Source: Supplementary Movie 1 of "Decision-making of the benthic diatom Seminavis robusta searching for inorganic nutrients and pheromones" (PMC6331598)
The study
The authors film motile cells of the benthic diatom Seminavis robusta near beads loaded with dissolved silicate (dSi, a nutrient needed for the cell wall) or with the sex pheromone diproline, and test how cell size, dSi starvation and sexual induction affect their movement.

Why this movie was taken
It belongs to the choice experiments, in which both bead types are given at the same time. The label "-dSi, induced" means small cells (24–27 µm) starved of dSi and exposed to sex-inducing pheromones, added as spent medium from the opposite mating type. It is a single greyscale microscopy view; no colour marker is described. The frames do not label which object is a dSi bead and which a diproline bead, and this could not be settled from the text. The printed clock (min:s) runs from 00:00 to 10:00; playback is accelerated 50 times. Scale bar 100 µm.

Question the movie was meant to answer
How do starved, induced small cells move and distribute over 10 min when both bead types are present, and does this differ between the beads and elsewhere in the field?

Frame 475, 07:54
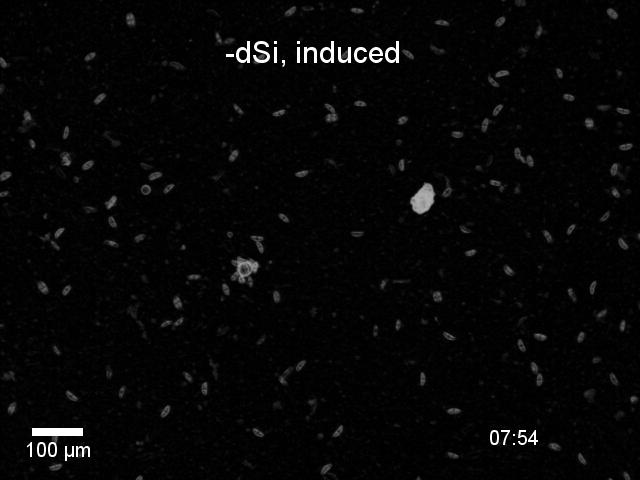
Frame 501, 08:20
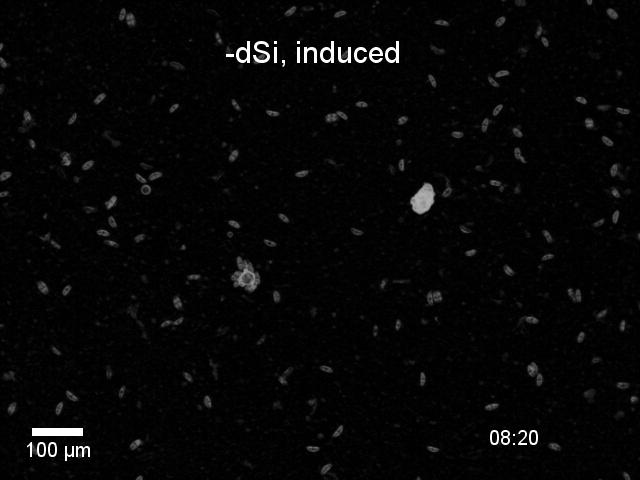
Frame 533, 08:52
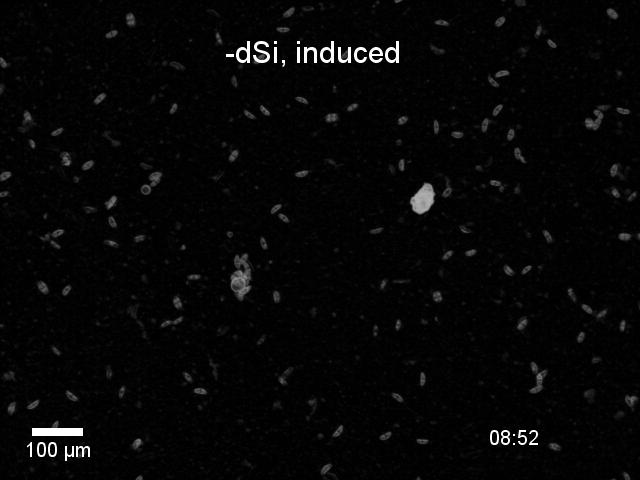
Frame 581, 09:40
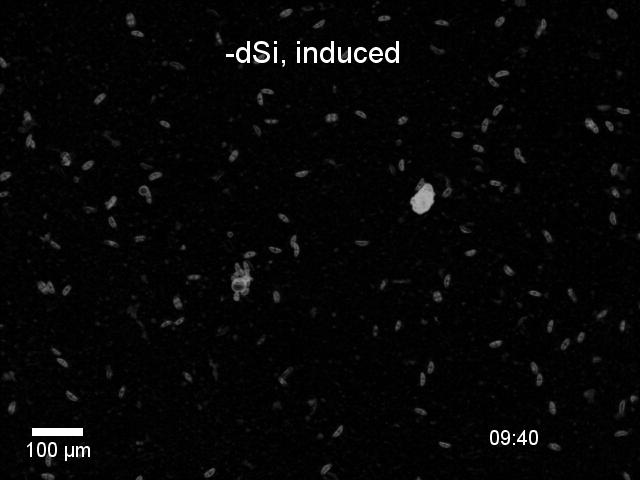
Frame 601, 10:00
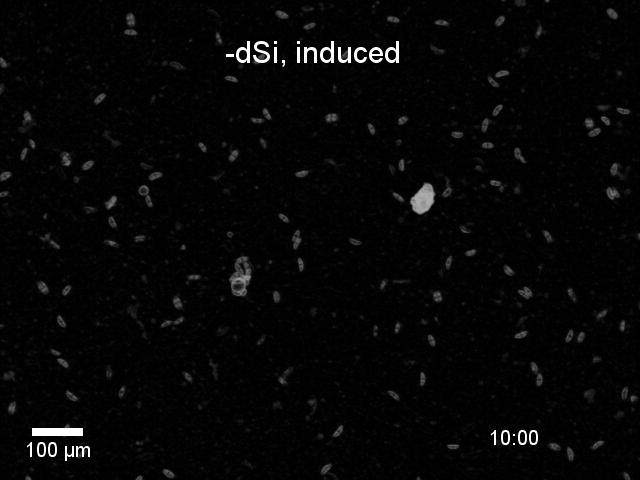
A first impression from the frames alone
Cells may linger at the site the attractive bead has vacated. Seen: the crowd and sphere shift down and left by roughly 65 µm, mostly between 06:48 and 08:32. Afterwards the crowd is lopsided. A loop of cells points back upward, and its tip (08:52, 10:00) and the detached cell about 65 µm above the sphere (09:08–09:40) lie close to the sphere's earlier resting position. The notes describe the loop and the detached cell but do not link them to the old site. Inference: something may stay behind when the source moves, such as a mucilage mat, pheromone bound to mucilage or substrate, or cells tethered there. A freely dissolved small molecule should disperse over this distance within seconds to tens of seconds, so a bound cue or sticky mucilage is likelier than a lingering cloud. Cells trailing behind a dragged bead could give the same picture.

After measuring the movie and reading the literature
One diatom revisits the bead's old spot
After one bead with clinging diatoms slid about 66 µm, its old resting place emptied for about 50 seconds and was then re-entered by a single cell from the crowd; this is real but happened once, and nothing in the movie shows that the bead left a cue behind.

The claim I keep is narrow: in one movie, after one bead shift, one cell returned to the bead's old position. Whether anything was left there is untested, and the measurements lean against it.

Diatoms gather on a ring-like bead, which the paper's Fig. 2A and movie legend support as the diproline bead. It slides 66 µm, mainly between 7:50 and 8:32, while the field stays put to 0.4 px. The crowd then extends toward where the bead came from. The old site is filled in 80% of later frames, other free directions at the same distance in 0-5%. This holds in 8 of 9 settings of disk size and threshold; the ninth fills no disk at all. So the geometry is real.

Lingering is not. When the bead leaves, the old site empties within seconds and stays essentially clear for about 50 s. Two cells then reach back from the crowd. One stands a short way off around 8:24-8:44 and rejoins. The other separates from the loop tip, sits 2-6 µm from the old centre for about 32 s, and rejoins. Three other mobile tracks passed within 40 px and none settled there; their closest approaches were 15-27 px. A sticky or scented patch should hold cells at once or catch passers-by; neither was seen, in a very small sample.

Ordinary behaviour covers most of this. Chains stood off the bead before it moved, and 14 of 59 long motile tracks pause at least 40 s. A faint line about one cell long lies beside the old site before and after the move, and the loop's right arm runs along it. I infer an empty frustule that may guide cells. Its match is strong from 3:00 on but poorer earlier, where a shifted match scored slightly better. Anchoring is a suggestion, not a result.

Measurements against my reading: no pre-move window (0 of 480, overlapping) had so long a dwell at this distance, maximum 45%, and the returning cell's position is strikingly close to the old centre. Trail direction, old site and faint object coincide, so one event cannot separate them. Movie 2 shows no such preference, 0 of 1, but its clump moves less than its own size.

The source paper counts cells and speeds near beads; what I read does not discuss a vacated site. The nearest opened paper shows diatoms gliding faster on older mucilage trails. A decisive test would move a loaded and a blank crowded bead by micropipette and stain the mucilage.

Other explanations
1. Trailing only: cells joined by mucilage strung out behind the moving bead (about 20%). For: the loop points back along the path and has a connected base. Against: the old centre emptied and was re-entered when the bead had already stopped, so passive dragging does not explain the returning cell.
2. Surface-bound cue or mucilage mat at the old site (about 8%). For: 2-6 µm match, only free direction occupied, no equal pre-move dwell. Against: empty for about 50 s, 1 cell, 0 of 3 passing tracks recruited, nothing comparable in Movie 2, weak.
3. Chance pause of one cell (about 6%). For: pauses are common (14 of 59 tracks), and one event among 11 free directions is about a 1 in 11 coincidence (inference). Against: exact position.
4. Lingering dissolved pheromone (about 1%). A small molecule crosses 66 µm in seconds (established physics).
5. Stage drift: excluded.

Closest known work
Nearest opened: PMC10547550 (passages). Non-photosynthetic Nitzschia glide faster on EPS trails laid earlier, form chains and push one another. Same in kind: deposited mucilage alters later movement. Left as new here: only a single return of one cell to a place an attractive source had left; no cause shown.
PMC6331598 (source, opened): same cells and beads, accumulation only.
PMC4742965 (opened, keyword passages): S. robusta at dSi beads, gradient stable for 1 h; no moved source found.
PMC6460271 (opened, keyword passages): phosphate beads, EPS gliding; no moved source found.
PMC4726125 (opened, keyword passages): sex-inducing pheromone; no trail or bound cue found.
PMC6517400 (not opened, abstract only): mucilage trails raise Navicula adhesion.
A search for persistent surface-bound cues in microalgae returned ants, termites and other animals.

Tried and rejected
Stage drift: rejected. Asymmetry as illusion or threshold effect: rejected. Faint line as a strand left by the bead: unlikely, since it is visible from the first frames, though the early match is imperfect. Connected-component reach: unhelpful, because cells below the bead fuse with the crowd before the move. Random field disks as a null: unhelpful, 4.4% are occupied at least half the time, immobile cells included. Movie 2 as a clean replicate: displacement too small for the clump size.

